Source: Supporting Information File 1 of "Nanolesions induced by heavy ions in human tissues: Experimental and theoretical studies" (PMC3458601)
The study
The authors use energetic heavy ions to damage DNA in cells, and microscopy of repair markers to examine the damage in different types of chromatin (compact heterochromatin and more open euchromatin). They also model the energy deposition by computer.

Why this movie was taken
It is the live-cell imaging part of the work, following a repair protein in one nucleus during irradiation. The cell is a living mouse embryo fibroblast (MEF) irradiated during filming with high-energy uranium ions (1 GeV/n). Green is GFP-XRCC1, a DNA repair protein; red is Cherry-HP1α, which marks chromocenters (heterochromatin). Overlap of green and red appears yellow. Single panel; each frame is a maximum projection of a 3-D image stack. The printed clock runs from -6 s to 562 s (about 9.5 min) over 86 frames, on average about 6.7 s apart. Shot noise from neutron scattering marks the irradiation time points. No scale is given.

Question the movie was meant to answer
Where and when does XRCC1 signal change in the nucleus after ion irradiation, and does its behaviour differ between chromocenters and the rest of the nucleus?

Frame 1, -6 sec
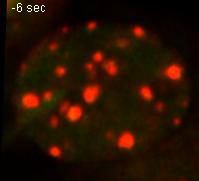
This interphase mouse fibroblast nucleus is in its pre-irradiation state, with its repair scaffold dispersed and its heterochromatin gathered into chromocenters. Mouse chromosomes cluster their pericentromeric satellite repeats into these compact bodies. HP1α concentrates there by binding histone H3 methylated at lysine 9, and from other work its molecules exchange within seconds to minutes. Here Cherry-HP1α marks roughly twenty chromocenters of varied size, some at the nuclear edge, with a faint haze between them where chromatin is more open.

XRCC1 has no enzymatic activity of its own. It holds together ligase III, polymerase β and other factors that mend base damage and strand breaks. In other studies, PARP1 senses breaks and builds poly(ADP-ribose), which captures XRCC1 within seconds. GFP-XRCC1 is now weak and spread through the nucleoplasm with no compact focus, as expected of a mostly mobile pool. A faint band over one end of the nucleus runs on past its edge, so it probably lies outside the nucleus and is not an XRCC1 domain. The largest chromocenters also show some signal in the GFP channel, which could be a little resident XRCC1 or bleed-through from bright Cherry-HP1α.

Each uranium ion should deposit dense, clustered damage along a narrow track, so XRCC1 accumulation can report where it passed. The test is whether compact chromatin delays or alters that recruitment. Because the stack is projected, overlap alone cannot prove that XRCC1 lies inside a chromocenter.

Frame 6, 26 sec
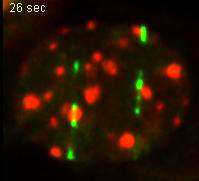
XRCC1 is being captured from the mobile pool onto DNA damaged along two nearly parallel paths, most simply explained by two uranium ions crossing the nucleus. Detector hits scattered inside and outside the nucleus at 0 and 6 s mark the irradiation and are not repair foci. By 6 s, XRCC1 already gathers along both: faintly on the first path, which crosses a large chromocenter, and more strongly on the second, which runs beside chromocenters. The two ions could therefore have arrived together. The foci brighten through 26 s but stay narrow, as expected if local PARP1 activity creates binding sites. The nucleoplasmic XRCC1 haze falls by about a fifth while the HP1α haze hardly changes, which fits depletion of the mobile pool, with some GFP bleaching possible.

Both tracks are beaded, perhaps because DNA density or energy deposition varies along them. In the crossed chromocenter, XRCC1 rises first where the path meets the two edges of the HP1α domain, by 13 s, at about the pace of the foci in HP1α-poor chromatin. The interior gains much less by 26 s. Compact chromatin therefore does not block recruitment, but XRCC1 probably loads its interior more slowly, with depth uncertain in projection. On the second path, a faint patch also forms beside another large chromocenter at the far nuclear edge. HP1α domains keep their arrangement.

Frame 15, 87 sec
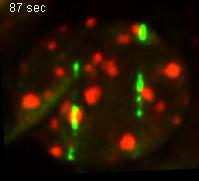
XRCC1 recruitment has passed from rapid capture to slower, uneven loading. The two ion paths stay narrow, so the damaged chromatin has not dispersed and binding remains local. In the crossed chromocenter, XRCC1 fills in between the bright ends, forming a nearly continuous streak across the HP1α domain by 87 s, about a minute after the ends became bright. Compact chromatin thus admits the scaffold, but its interior apparently loads more slowly than its edges, though the projection cannot exclude signal above or below. HP1α is not grossly lost there, although its saturated display would hide a modest change.

Elsewhere, the middle bead on the second path strengthens until about 87 s, while the bead farthest along peaks near 55 s and then holds or slips slightly. The focus nearest the nuclear edge on the first path also peaks near 55-60 s, then weakens and becomes patchy. Local PAR turnover, different lesion loads or a focal shift could explain why sites peak at different times. A diffuse band brightens in both channels, but it was present before irradiation and extends beyond the nucleus, so it is not recruitment and more likely reports a change in imaged depth.

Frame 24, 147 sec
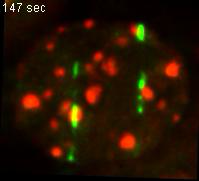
XRCC1 binding now begins to differ along the ion paths: it holds at the strongest sites while several weaker ones lose signal. Across the crossed chromocenter it remains a bright, nearly continuous streak, and the large focus beside the small chromocenter at the nuclear edge also persists. On the first track, the focus in HP1α-poor chromatin loses about a quarter of its peak signal and becomes more elongated, and the edge focus dims to about 60%. On the second track, the middle bead and its larger neighbour weaken, while the farthest bead holds. Declining PAR and release of XRCC1 as simple lesions are mended could explain this. However, several sites on both tracks step down together at about 125-150 s, just as the diffuse band outside the nucleus fades, so a shift in imaged depth probably contributes. Display saturation could hide decline at the persistent sites.

The streak neither bends nor clears from the chromocenter. In other studies of mouse cells, heterochromatic double-strand breaks repaired by homologous recombination move to the chromocenter periphery, while those repaired by end joining in G1 stay inside (PMC5577469, PMC9458887). This cell's cycle stage is unknown, so staying put is not itself abnormal. HP1α still marks the crossed domain.

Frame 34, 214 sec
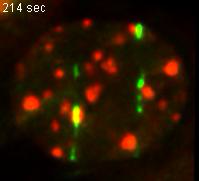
XRCC1 continues to separate into a persistent pool at the crossed chromocenter and a slowly declining pool in HP1α-poor chromatin. Across the HP1α domain, the streak evens out and stays bright through 214 s, while the XRCC1-rich tip projecting beyond the domain shrinks. The focus farther along the same path dims gradually but stays where it formed, which fits XRCC1 leaving faster than it rebinds as PAR is removed and easier lesions are repaired.

Dense DNA in the chromocenter probably holds more lesions, or repairs them more slowly. Compaction is not the only factor, though: on the other path, the strong focus touching a chromocenter and its neighbouring beads largely persist, so local lesion load may also matter. Saturation and small focal changes limit any comparison of rates.

HP1α still surrounds the streak, with no clear cavity or sideways displacement of damage, so repair is proceeding without visible rearrangement of the domain.

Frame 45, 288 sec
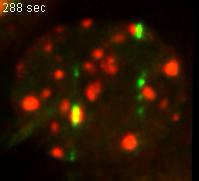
XRCC1 continues to leave both ion paths, and the farthest bead on the second path now joins the decline. That bead, which had held most of its signal, falls from about two-thirds to about 40% of its peak, mostly before 250 s. The middle bead falls to about half and their larger neighbour to under 60%, continuing a loss under way since about 130 s. On the first path, the focus in HP1α-poor chromatin drops to about a third of its peak and the one at the nuclear edge to about 40%. Falling PAR and completed repair of simpler lesions would explain this, as would some photobleaching at weak sites.

XRCC1 stays strong across the crossed chromocenter, apart from its shortening tip on the side facing the edge focus, and at the focus touching the small peripheral chromocenter, which loses only a little. That favours a longer-lived pool in or beside dense chromatin, although saturation may hide some loss. The nucleoplasm does not visibly brighten, perhaps because released molecules are diluted or bleached. The streak still lies within HP1α signal, with no clear outward movement of damage.

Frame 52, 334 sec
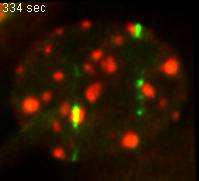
XRCC1 keeps leaving the damaged HP1α-poor chromatin on the first path, while the pool across the chromocenter holds. The open-chromatin focus loses about another third of its signal, reaching a faint smear at roughly a fifth of its peak by 334 s. It stays on the track, as expected if PAR is removed and XRCC1 rebinds less there. At the nuclear edge, the weak focus on the same path survives as a thin line with little further loss, so release is uneven even outside chromocenters.

On the second path, the bead farthest along looks sharper from 314 s and compact at 334 s, but its total signal rises only slightly. This is a plateau after its earlier drop rather than clear new recruitment, and focus may explain the sharpness. Their larger neighbour does keep shrinking.

The chromocenter streak does not measurably narrow or weaken over this interval, although saturation could mask a small loss, and the tip facing the edge focus is distinct again. HP1α still flanks it, mostly on one side, with no clear expulsion of damage.

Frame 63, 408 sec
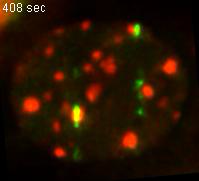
XRCC1 release has slowed, with only small losses over this interval. The HP1α-poor focus on the first path, already a faint smear at 334 s, remains barely visible through 408 s at about a fifth of its peak. This suggests a small residue of lesions still rebinding XRCC1, perhaps clustered breaks that are slower to repair, although weak out-of-focus signal is possible. At the nuclear edge, the thin line on the same path blurs at times while its total signal changes little.

On the second path, the two small beads flicker but keep their positions and signal, while their larger neighbour continues to lose XRCC1. The strong focus touching the small peripheral chromocenter shortens and dims slightly by 408 s, so contact with heterochromatin does not guarantee undiminished retention.

The crossed chromocenter still holds its bright XRCC1 streak flanked by HP1α, without visible bending or expulsion. Several undamaged chromocenters, including a large one nearby, also lose HP1α signal, which points to focal drift or bleaching and makes the modest XRCC1 losses less certain.

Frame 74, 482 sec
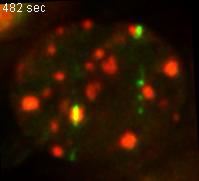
XRCC1 is now leaving the crossed chromocenter, while the damaged HP1α-poor chromatin on the same path falls almost to background by 482 s. The streak holds until about 455 s, then becomes slimmer and shorter within roughly 30 s and loses about a tenth of its visible signal, while its middle stays bright. Net release has probably become visible at this most persistent site, although saturation prevents a rate estimate. The edge focus on the same path dips at the same time and recovers slightly, so a focal change may contribute. With the streak slimmer, HP1α is visible on both sides of it, earlier mostly on one. This fits damage still lying within the domain rather than expelled from it, with depth uncertain.

On the second path, the larger focus beside the chromocenter has shrunk enough for XRCC1 to resolve into three compact beads, which suggests small, long-lived lesion clusters. The focus at the peripheral chromocenter remains strong.

Chromocenters and most foci shift together as if the nucleus turned slightly, or was imperfectly registered, so this is not evidence of independent break movement.

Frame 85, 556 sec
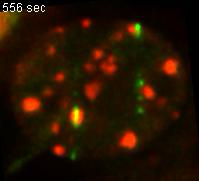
XRCC1 changes little at most sites, while slow net release continues at the crossed chromocenter. There the streak becomes thinner and loses another tenth or so of its signal by 556 s. The loss is greatest toward its end facing the HP1α-poor focus, while the middle, within the HP1α domain, stays near maximum display brightness. This reverses the early pattern, when the ends were brighter than the middle. It is therefore unlikely that bound XRCC1 has moved outward, although resolution and saturation limit that reading. HP1α is visible on both sides. Falling PAR and fewer unrepaired lesions would explain the release; in laser-damaged cells XRCC1 can also remain after PAR is gone (PMC3784821), so retention need not mean continued PAR synthesis. Focus and bleaching may contribute.

On the second path, XRCC1 at the peripheral chromocenter alternates between elongated and compact, ending as a bright head with a dim tail. The three beads flicker in place, the middle one weakest, at about a third of their peak signal. The first path's edge focus also persists.

Prolonged retention across the chromocenter contrasts with near-complete loss from the HP1α-poor focus on the same track, but persistent beads elsewhere suggest that lesion load matters alongside compaction. One nucleus and a projection cannot separate these causes.

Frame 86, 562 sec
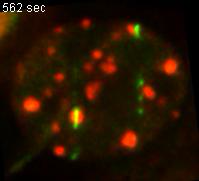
XRCC1 binding does not measurably change in these last six seconds, so the system ends with a reduced retained pool at a few damaged sites. The streak across the crossed chromocenter still runs through HP1α signal on both sides, and its tip facing the edge focus is slightly brighter, within frame-to-frame variation. The focus at the peripheral chromocenter turns elongated again and the three beads hold their places, which is flicker rather than new recruitment or loss.

A trace of XRCC1 remains in the HP1α-poor chromatin on the first path, at little more than a tenth of its peak, perhaps from a few lesions still rebinding it. Overall, XRCC1 reached open chromatin and the edges of the crossed chromocenter within seconds, filled the chromocenter's interior over about a minute, and then left unevenly, staying longest at the crossed chromocenter and the peripheral focus. Slower repair or higher lesion density in compact DNA probably contributes, but this movie cannot separate them.

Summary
XRCC1 is a scaffold for base-damage and strand-break repair; in other work, poly(ADP-ribose) made at breaks captures it. At -6 s it is spread through the nucleoplasm, while HP1α marks about twenty chromocenters. After the irradiation signal at 0 s, XRCC1 gathers along two nearly parallel ion paths, both detectable by 6 s and clear by 13 s, while the nucleoplasmic pool falls by about a fifth. One path crosses a large chromocenter, where XRCC1 first marks the edges (13-26 s) and forms a nearly continuous streak by 87 s. Decline starts at about 60 s at one edge focus and by about 100-130 s at other weak sites. The HP1α-poor focus on the same path falls to half its peak by about 220 s, about a fifth by 334 s and almost background by 482 s. The chromocenter streak holds until about 455 s, then thins but persists to 562 s, as do the peripheral focus (a little over half its peak) and three beads (about a third). The damage stays in narrow lines, and HP1α still flanks the streak. Falling poly(ADP-ribose) and completed repair probably drive the release, though bleaching and shifts in imaged depth contribute, especially at 125-150 s.

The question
The movie answers this partly. It shows clearly where and when XRCC1 changes: along two narrow paths within seconds. Behaviour differs on one path in two ways. The edges of the crossed chromocenter load as fast as open chromatin, but its interior lags, becoming nearly continuous only by 87 s. The chromocenter then retains XRCC1 while the HP1α-poor focus fades (147, 288, 334, 482 and 562 s). However, beads and an edge focus outside HP1α domains also persist at reduced level, so chromatin type is not the only factor. In the paper's companion movie, a second chromocenter also loads edges first (20-27 s) and fills by about 67 s, but most of its signal is gone by about 470 s, so retention for nine minutes is not general, although focus may differ. The projection hides depth, and saturation makes the chromocenter's loss rate an underestimate.

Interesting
1. XRCC1 marks the crossed chromocenter's edges before its interior, then late on the ends fade while the middle stays bright. Compaction might slow access or poly(ADP-ribose) synthesis inside and later slow repair or release. In other work PARP1 itself is enriched in mouse chromocenters (PMC9458887), so simple exclusion of the sensor is unlikely. Confidence is moderate for the edge-first order, seen in two chromocenters, and low for the cause. Unsaturated, faster 3-D imaging of many crossed chromocenters, with a poly(ADP-ribose) sensor, would test this.

2. XRCC1 forms separate beads with gaps between them, and the beads keep their places for over nine minutes. The gaps could be DNA-poor regions such as nucleoli, and the beads clustered lesions on chromatin with little mobility. The fixed positions are fairly certain, the cause is not. A live DNA dye, a nucleolar marker, and later γH2AX staining of the same nucleus would help.

3. HP1α does not visibly accumulate at the HP1α-poor foci and is not grossly lost from the crossed chromocenter. Early repair may need neither, although other studies report HP1 proteins transiently deposited at euchromatic breaks (PMC5577469). Confidence is moderate for large changes at the foci and low inside the chromocenter, where the HP1α display is saturated. Nor does the streak shift outward here, although the authors describe a drift toward the periphery in the companion chromocenter. Unsaturated HP1α imaging with FRAP, comparing hit and unhit domains over a longer time, would test this.

